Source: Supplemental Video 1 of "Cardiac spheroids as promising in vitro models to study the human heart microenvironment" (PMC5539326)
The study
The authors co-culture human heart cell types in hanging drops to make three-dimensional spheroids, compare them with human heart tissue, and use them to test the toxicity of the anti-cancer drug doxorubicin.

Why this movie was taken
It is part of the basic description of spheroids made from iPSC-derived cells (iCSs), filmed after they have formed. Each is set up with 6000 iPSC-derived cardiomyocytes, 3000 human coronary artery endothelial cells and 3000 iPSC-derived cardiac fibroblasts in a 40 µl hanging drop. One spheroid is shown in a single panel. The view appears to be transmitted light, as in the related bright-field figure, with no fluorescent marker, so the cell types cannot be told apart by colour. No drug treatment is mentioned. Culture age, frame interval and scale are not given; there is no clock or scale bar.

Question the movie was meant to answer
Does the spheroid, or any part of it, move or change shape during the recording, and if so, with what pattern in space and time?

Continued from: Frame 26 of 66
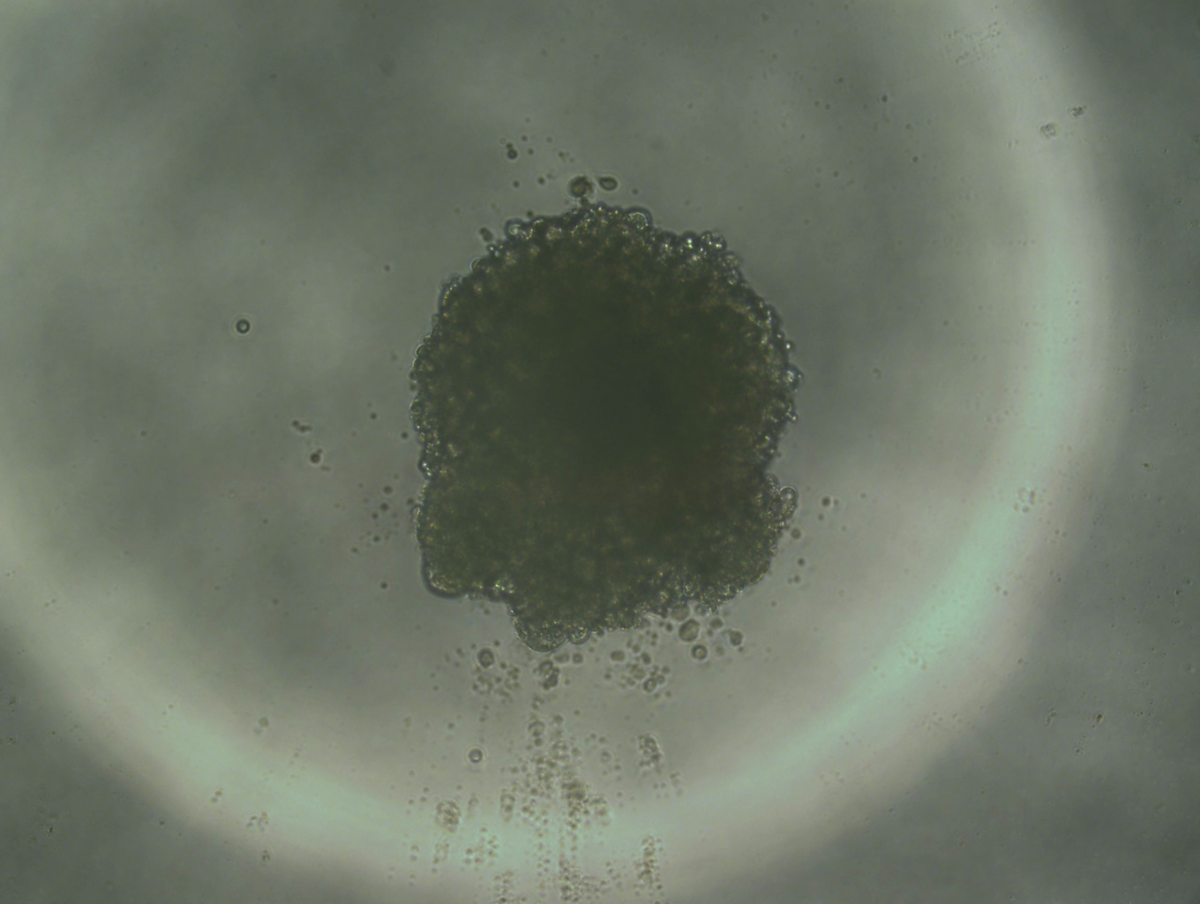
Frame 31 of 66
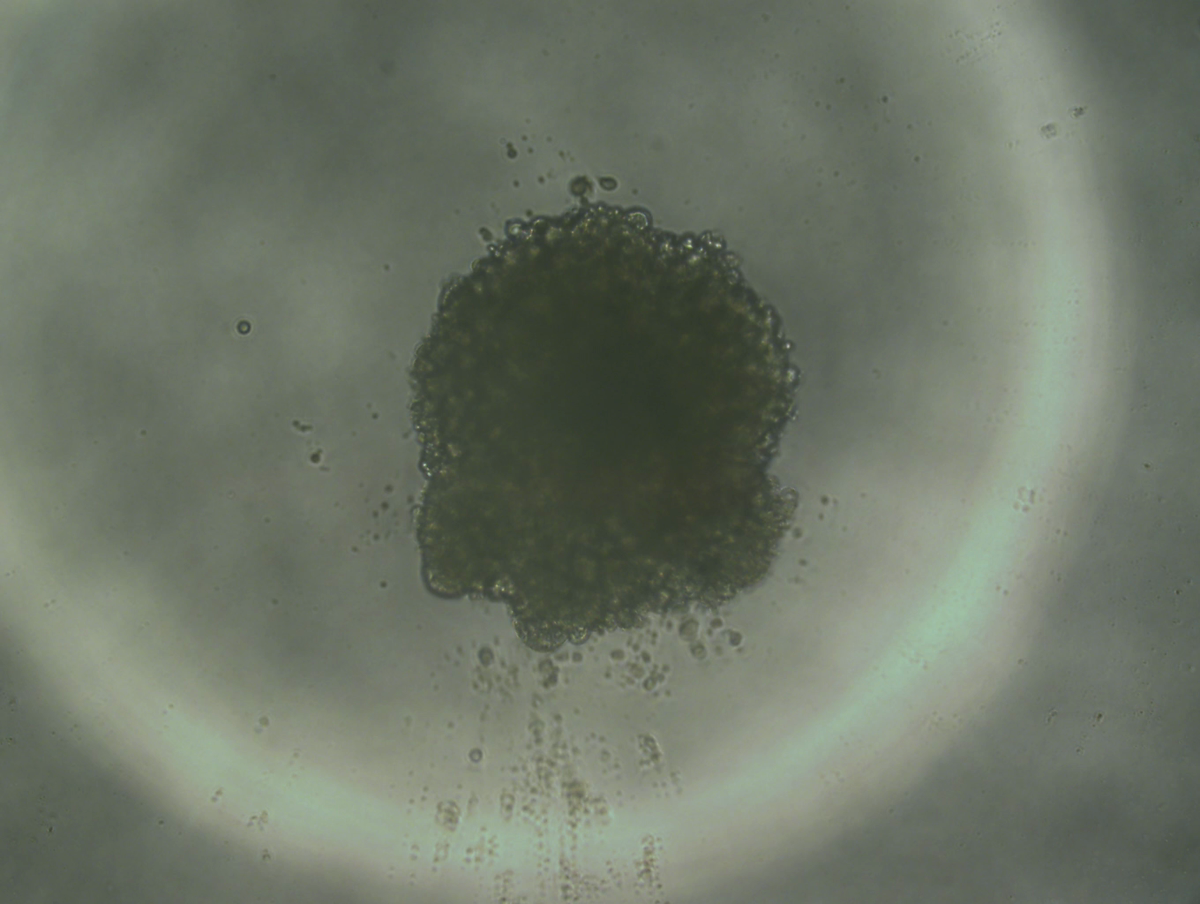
The cardiomyocytes have begun a second twitch, so the earlier movement was not a one-off event. The spheroid stays still through frame 30, then in frame 31 the lobe beyond the notch suddenly shifts slightly outward and its rim cells smear into streaks, much as in frame 5. The opposite flank blurs and edges outward in the same exposure, and only the domed end and the isolated free cell barely move. Small loose cells against the lobe go outward with it, while larger ones beneath edge toward the tissue, roughly reversing their motion during the first return.

The repeat after a long quiet pause fits a spontaneous pacemaker reaching threshold, followed by calcium release and sarcomere shortening. Both sides again set off within one frame, so the movement gives no sign of where excitation starts; any spread across the tissue is faster than the sampling. The two onsets lie about 26 frames apart, giving one beat interval. Regularity needs another, which would be expected near frame 57.

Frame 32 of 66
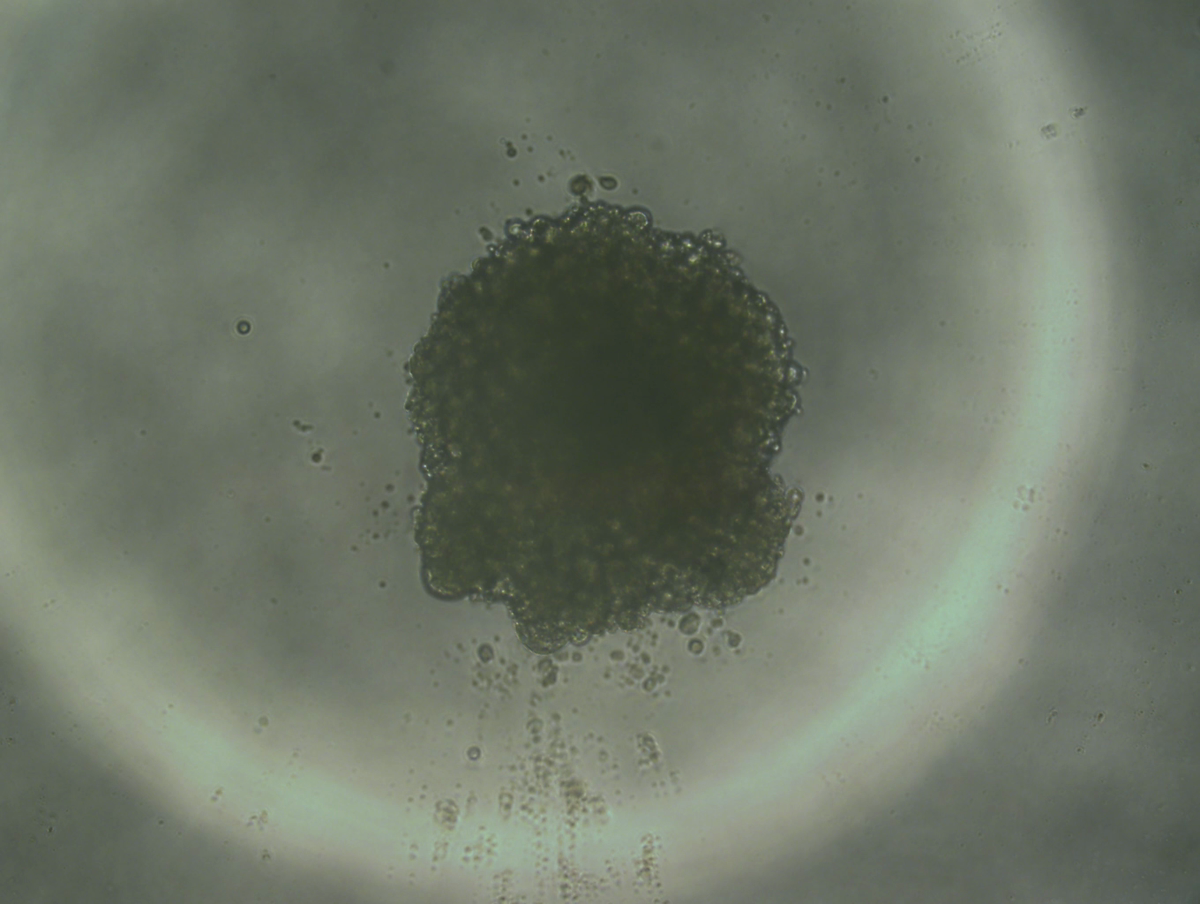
The second twitch has reached about its fullest visible extent and repeats the first one's pattern. Between frames 31 and 32 the lobe moves further outward and its smeared rim cells become sharp, so they have slowed or paused. Both flanks of the main body also move out, and the domed end and far tip edge outward by a smaller amount. The whole outline again expands, more in width than in length, as in frame 6, so the cardiomyocytes probably shorten along the hidden line of view.

This repeat suggests a stable arrangement of contractile and compliant tissue, possibly with a similar excitation route. Gap-junction coupling could recruit all sides within a frame, but passive pushing by a contracting core remains possible. The lobe stands out because it moves furthest, not because it moves earlier.

Loose cells along the lobe's edge move outward, one near the notch moves inward, and larger ones beneath approach the tissue. These mixed paths fit fluid displaced around the beating tissue better than a shift of the drop.

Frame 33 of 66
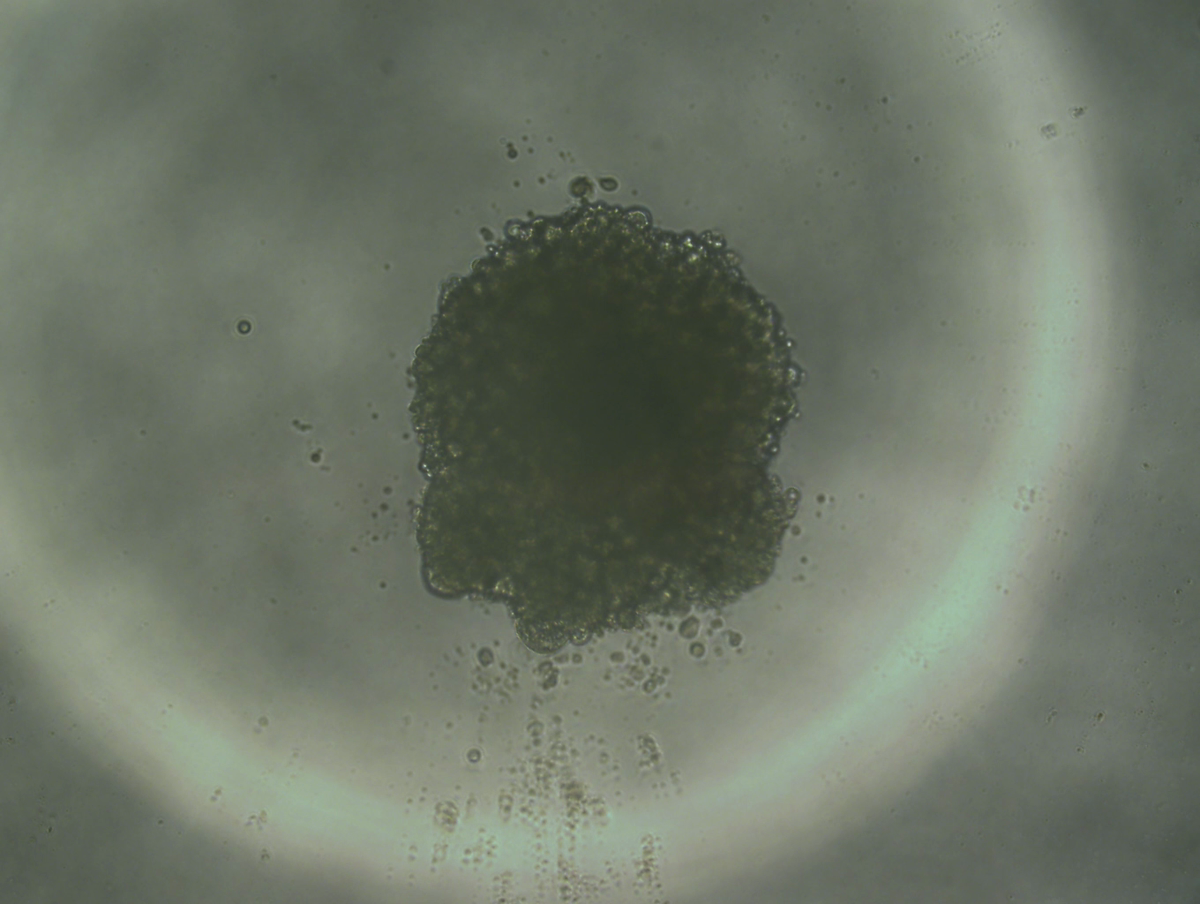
The spheroid has entered the fast return phase of its second twitch, most likely relaxation of its cardiomyocytes. From frame 32 to frame 33 the opposite flank draws back about three-quarters of the way. The lobe's outer and lower edges come back about half-way with their rim cells streaked again, and the domed end and far tip have hardly begun to return. Onset, fullest displacement and return again fall in successive frames, as in frames 5 to 7, and the same side again leads the return. That repeat suggests each excitation triggers a calcium transient of similar duration, ended by reuptake into the sarcoplasmic reticulum and extrusion from the cell, though one-frame steps would hide modest differences.

Loose cells largely reverse their outward-phase paths: those on the lobe's edge move inward, the one near the notch edges outward, and larger ones beneath move away. At this small scale viscosity dominates, so displaced fluid would nearly retrace its path as the tissue recoils. The uneven return could reflect regional differences in relaxation, but passive recoil around one contracting region remains possible.

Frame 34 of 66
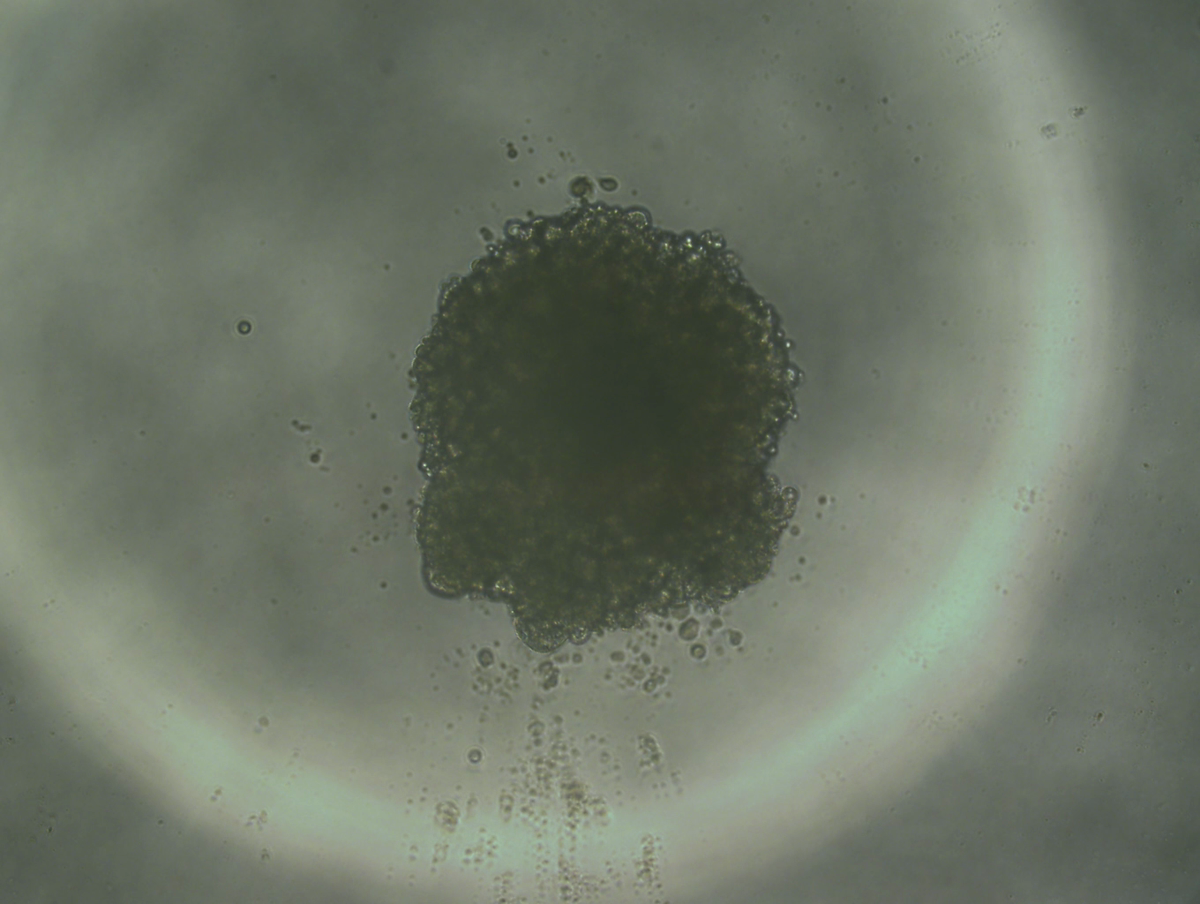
The spheroid is completing the fast part of its return, most likely as its cardiomyocytes lower their calcium and cross-bridges let go. From frame 33 to frame 34 the lobe's outer edge draws in further and its lower edge pulls back enough to expose loose cells it had partly covered. Its rim cells, streaked in frame 33, are sharper again, so they have slowed. The flank above the notch and the far tip also draw in clearly, the domed end a little, and the opposite flank, already mostly back, moves least.

This is the order seen after the first twitch, so the staggered return is a reproducible property of the tissue. Regions may differ in stiffness or in how they are held by their neighbours, or their myocytes may contract or relax at different times; the outline alone cannot separate these. Outward motion took about two frames and the return at least two, too coarse to compare their speeds reliably.

Loose cells continue their return-phase paths: small ones along the lobe move inward, while those near the notch and larger ones beneath edge away.

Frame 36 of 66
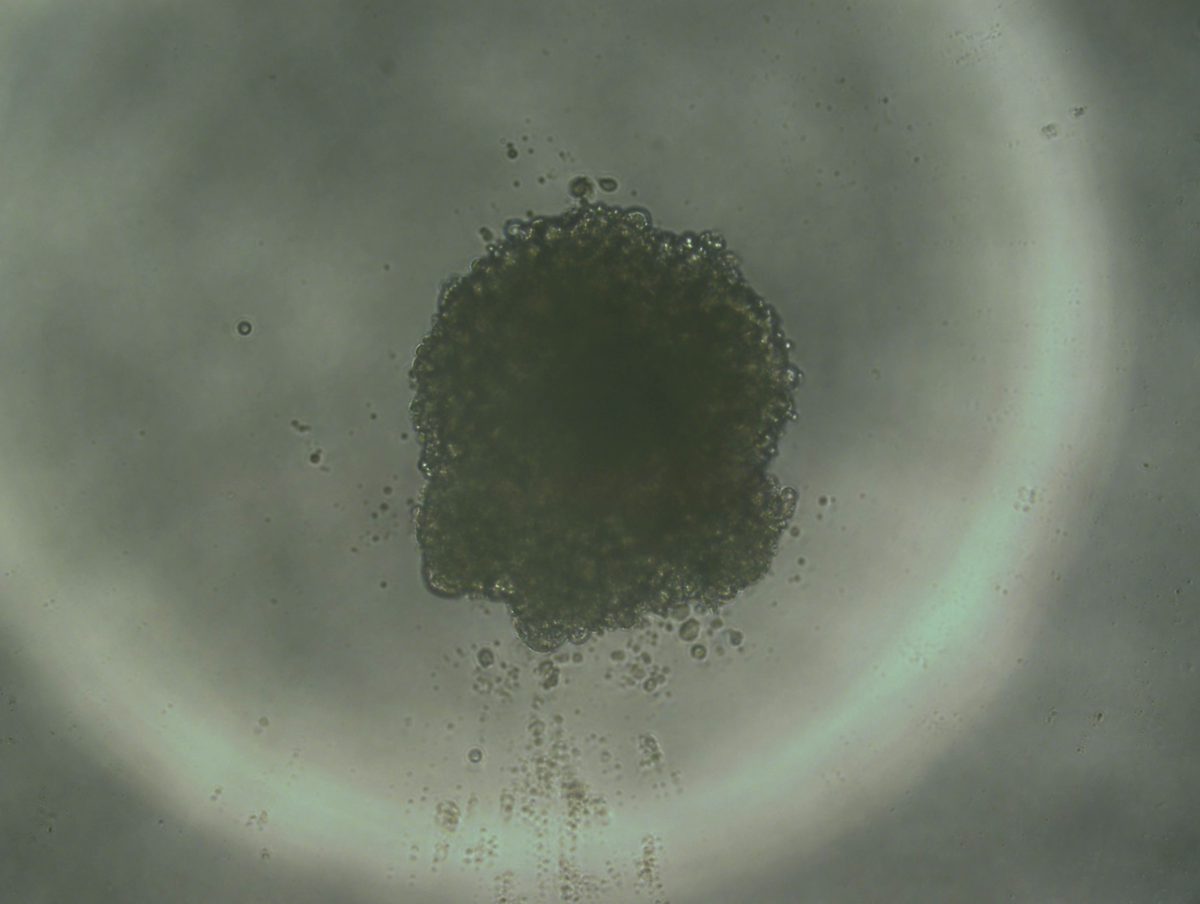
The second twitch is running out, and the tissue is settling toward diastole. From frame 34 to frame 36 the lobe's rim cells beside the notch creep only slightly further inward and stay sharply resolved. The domed end and the flank above the notch creep in by a similar amount, while the opposite flank almost holds still. Large loose cells beneath the lobe barely shift, so the flow driven by the fast return has largely died away.

The same slow tail came at the same delay after the first onset, between frames 8 and 10. A repeated fast-then-slow return fits relaxation: the cardiomyocytes probably clear most of their calcium early, then the last cross-bridges detach while viscous cells and matrix creep back. Again there is no outward rebound, which further weakens the idea of an active inward pull by the lobe. No extra twitch interrupts the return, so I see no sign of a premature beat, though small movements in the opaque core could be missed.

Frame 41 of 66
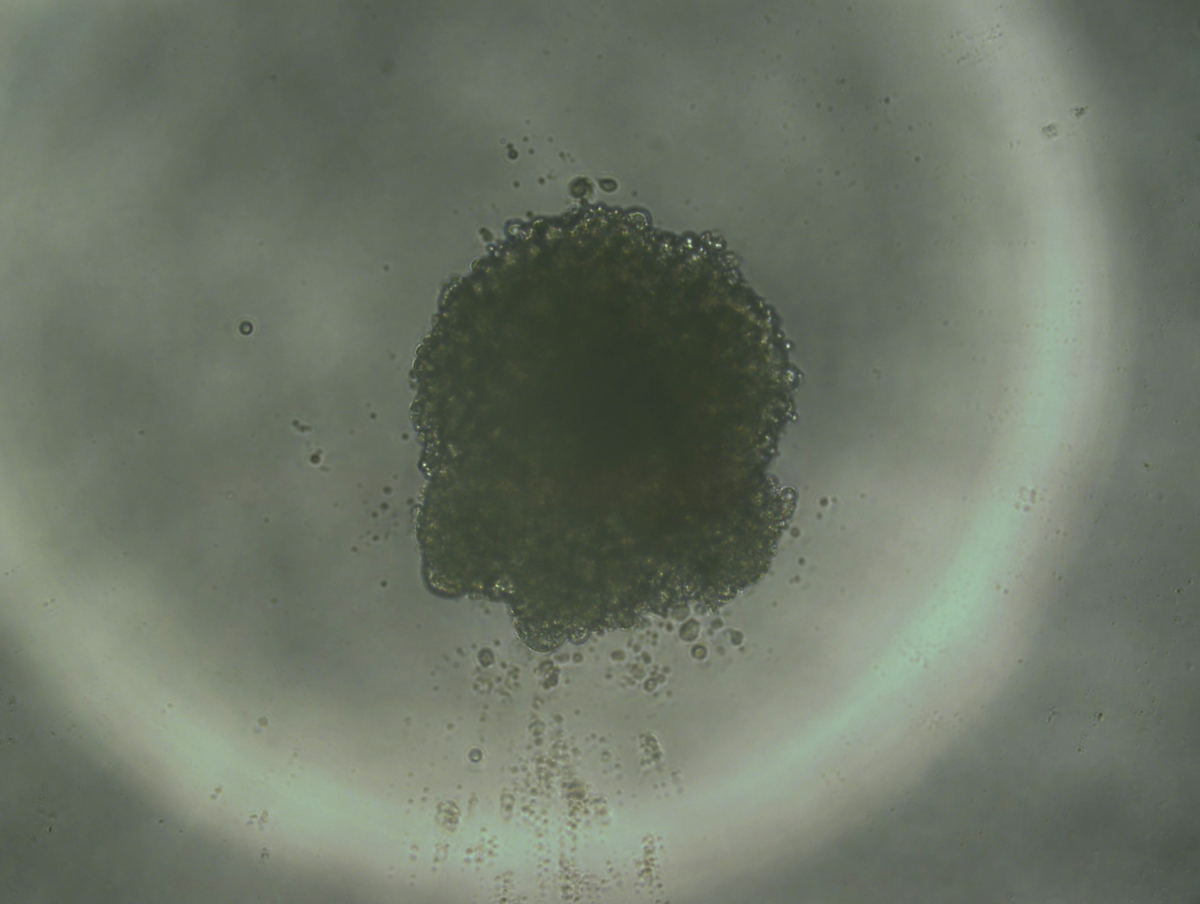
The spheroid has come to rest again, so its cardiomyocytes have probably returned to diastole. From frame 36 to frame 41 the lobe, notch, opposite flank and domed end keep their outlines and the rim cells stay sharply resolved; the slow inward tail has almost run out, with only a trace left on the flanks. Ten frames after the second onset, the tissue is nearly as quiet as it was by frame 17 after the first.

I see no small aftercontraction following either twitch, so there is no mechanical hint of calcium overload, in which spontaneous sarcoplasmic reticulum release can move heart cells between beats. Weak events in the opaque core could still be missed. The membranes have probably repolarised and regained excitability, leaving the next beat to wait on the pacemaker. The small cell near the notch and the isolated free cell drift slightly while the tissue edge holds still, which fits residual fluid movement.

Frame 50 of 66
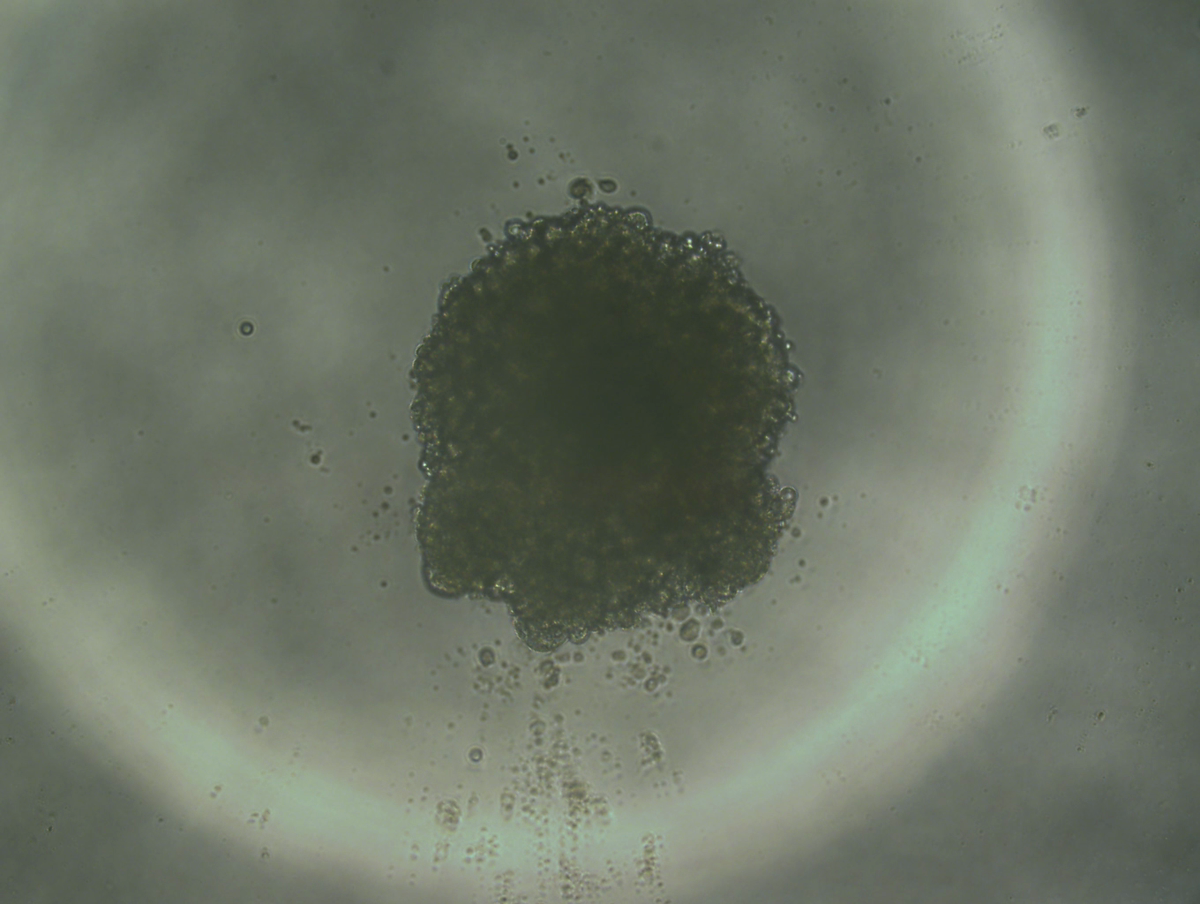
The spheroid stays relaxed, so its cardiomyocytes are probably still in the diastole that follows the second twitch. From frame 41 to frame 50 the lobe, notch, opposite flank and domed end hold their outlines, and no rim cells smear. By frame 50, 19 frames after the second onset, no early beat is visible. The first pause was equally quiet at this stage, which fits a single slow pacemaker controlling the visible beats, although a weakly contracting patch in the opaque core could be missed.

The stable outline also shows that compaction and migration are too slow to reshape the spheroid visibly over this stretch, leaving the twitches as its only clear tissue movement. A few small loose cells beside the lobe creep very slightly while the rim stays put, again more like fluid drift than contraction. If the interval repeats, the next beat is still due near frame 57; this pause alone does not establish regularity.

